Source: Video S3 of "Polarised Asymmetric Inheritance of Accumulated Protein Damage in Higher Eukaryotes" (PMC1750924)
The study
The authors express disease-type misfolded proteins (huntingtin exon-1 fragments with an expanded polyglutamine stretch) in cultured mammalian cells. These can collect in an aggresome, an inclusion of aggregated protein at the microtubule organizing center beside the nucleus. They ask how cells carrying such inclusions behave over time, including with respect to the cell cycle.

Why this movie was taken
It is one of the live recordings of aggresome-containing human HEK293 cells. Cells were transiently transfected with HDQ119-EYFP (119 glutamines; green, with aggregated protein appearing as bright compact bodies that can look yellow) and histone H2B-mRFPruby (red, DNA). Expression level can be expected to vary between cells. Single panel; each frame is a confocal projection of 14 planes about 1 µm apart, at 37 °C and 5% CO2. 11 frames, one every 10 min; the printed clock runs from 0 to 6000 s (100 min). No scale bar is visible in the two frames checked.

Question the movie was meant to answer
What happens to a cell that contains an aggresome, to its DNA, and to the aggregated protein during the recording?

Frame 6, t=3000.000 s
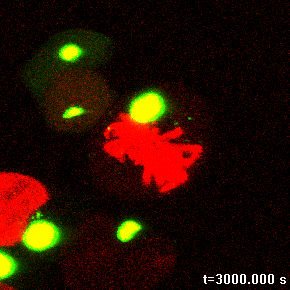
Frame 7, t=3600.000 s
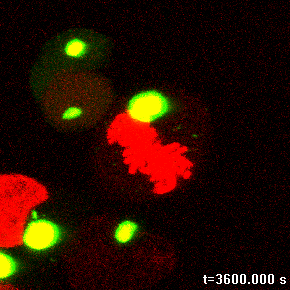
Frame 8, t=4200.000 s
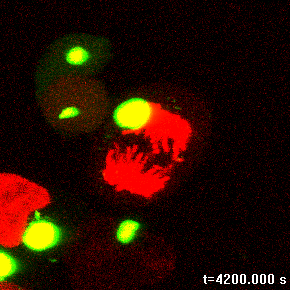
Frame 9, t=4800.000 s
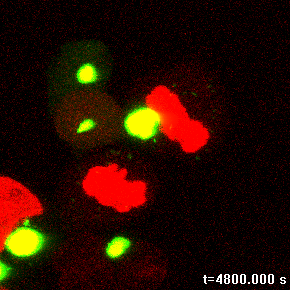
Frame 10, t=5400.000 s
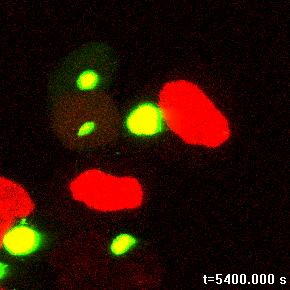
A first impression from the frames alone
At anaphase the aggresome is overtaken by its sister set and comes to lie closer to the division plane. Seen: at 3600 s the HDQ119 body is on the outer (polar) flank of the plate near one end. At 4200 s it overlaps the end of the upper set, and by 4800 s it is on that set's inner face. By eye, its distance from the midplane along the division axis falls by roughly one aggresome radius between 3600 and 4200 s, so its inner edge lies near the plane where the dark cleft appears at 4800 s. It hardly moves in the field while the chromosomes pass it. Known: cargo linked to a centrosome should move poleward ahead of the chromosomes. Inference: the body is passive bulk cargo, perhaps carried by equator-directed cortical or cytoplasmic flow. Its one-sided inheritance may be decided by a small offset from the furrow. The notes record the inner-face position but not this relative movement toward the equator.

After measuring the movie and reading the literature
Separating chromosomes overtake the protein clump during division
In two of two filmed human cells where it could be measured, the separating chromosomes passed a large clump of disease protein and left it nearer the cell's division plane than the chromosomes were, in flat projections; whether the clump itself moves towards that plane, and why, could not be tested.

No movie here shows spindle poles, cell cortex, flow or depth, so the cause of what follows is untested. What can be checked is the order of two objects in projection: the aggresome and the sister chromosomes on its side.

The passing is real by 4800 s. In the main cell the aggresome centre is 34 px on the polar side of the plate at 3600 s. At 4800 and 5400 s it is about 21 and 18 px from the midplane while its set is at 46 and 58 px. Turning the division axis by 20° either way leaves the set ahead in each of the last three frames. At 4200 s the order is not secure: the lead is 8 px, and becomes -5.5 px at one extreme. The other recording with labelled DNA, S4, shows the set ahead at its anaphase frame (44 against 18-21 px), robust to the same turn, less so in its next two frames. That is 2 of 2 measurable cells. The three other movies opened have no DNA label.

The approach to the plane is weaker. The 14 px fall from 3600 to 4200 s becomes 3-9 px if the sets' own orientation is used. Distance to the midpoint first changes little (46 to 43 px), then reaches 31 px, and later rises. In S4 most of the approach came before anaphase, and the distance rises afterwards. The statement that the body hardly moves is wrong: 16.6 px, or 13.8 px after fitting neighbours.

My reading, an inference, is that a 6 µm body off the spindle axis and near the cell edge is poorly coupled to the separating chromosomes and is left behind. Equatorward flow is possible but untraced. Attachment to a pole is not excluded: in the paper's anaphase cell (Fig 2D) a large aggresome beside its set has a centrosome close to its edge, and a telophase cell (Fig 2F) carries its aggresome on the outer side. Lagging is therefore not general.

The source prints these frames in Fig 3B and describes association with one pole, not overtaking. Mitochondria gathering at the equator in anaphase are known, as is vimentin-directed aggregate inheritance. What remains new is a measured order in two cells. Whether a small furrow offset decides inheritance is untested; in both, the body stayed on its metaphase side. 3D imaging with a centrosome marker would decide.

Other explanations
1. Tethered to the pole by its rim, about 0.35 as a contributor. For: the paper reports association with one pole, under 2 µm from the MTOC on average; in the Fig 2D anaphase cell a large aggresome lies lateral to its set with a centrosome close to its edge, so a large body's centre can lag although its rim is at a pole. Against: in S3 frame 9 the set lies between the body and the expected pole, but that pole position is inferred.

2. Projection, tilt or axis error only: about 0.4 for the frame 7-8 fall in distance, about 0.1 for overtaking by 4800 s. For: the plate turns in frames 5-7; axis error can erase the drop and, in frame 8, even the order; depth is unknown. Against: the midpoint distance falls from 46 to 31 px by frame 9, and the set leads in frames 9-11 at every axis tested.

3. Field drift: about 0.05 for frames 7-8; a real confounder of field motion for frames 8-9 (about 9° rotation), though not of distances taken within a frame.

4. Occlusion of the upper set by the aggresome, saturated in red: hull completion changes most values by under 1 px, but centroid axis and plate normals still disagree by up to 20°.

5. Push by the abutting upper-left cell: about 0.15; seen to abut, untested.

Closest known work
Nearest: PMC1750924 (source, opened): same cell; prints the frames, reports one-sided inheritance and pole association. Left as new: only the measured order of aggresome and sister set in two cells.
PMC3749163 (passages opened): HeLa mitochondria are even around the metaphase plate, then gather at the equator and leave the poles after anaphase onset. Same stage and direction; differs in being many small organelles, quantified in many cells, with cytoskeleton drugs. 
PMC7658978 (passages opened): vimentin gathers aggregates and directs their asymmetric partitioning; no position relative to separating chromosomes in the passages read.
PMC6744490 (passages opened): vimentin moves to the mitotic cortex; a possible anchor, no aggresome track in the passages read.
PMC12143881 (abstract only): ER-derived aggregates cleared through mitosis; different fate.
PMC4050583 (tried from memory): not in the open collection; unread, not evidence.

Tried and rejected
Axis turned ±20° with both body and set reprojected: overtaking survives in S3 frames 9-11 and S4 frame 7, but not securely in S3 frame 8 or, at one extreme, S4 frames 8-9; my earlier statement that overtaking is secure from 4200 s is withdrawn. Plate normals instead of the centroid axis: the drop shrinks from 14 to 3-9 px, so a firm one-radius fall is rejected. Visible versus hull-completed masks: little change. Neighbour registration: usable for frames 7-8, poor for 8-9. Small specks as internal comparison: mixed positions, untracked. S1 and S2: one-sided body, no DNA. S5: multiple inclusions, not comparable.

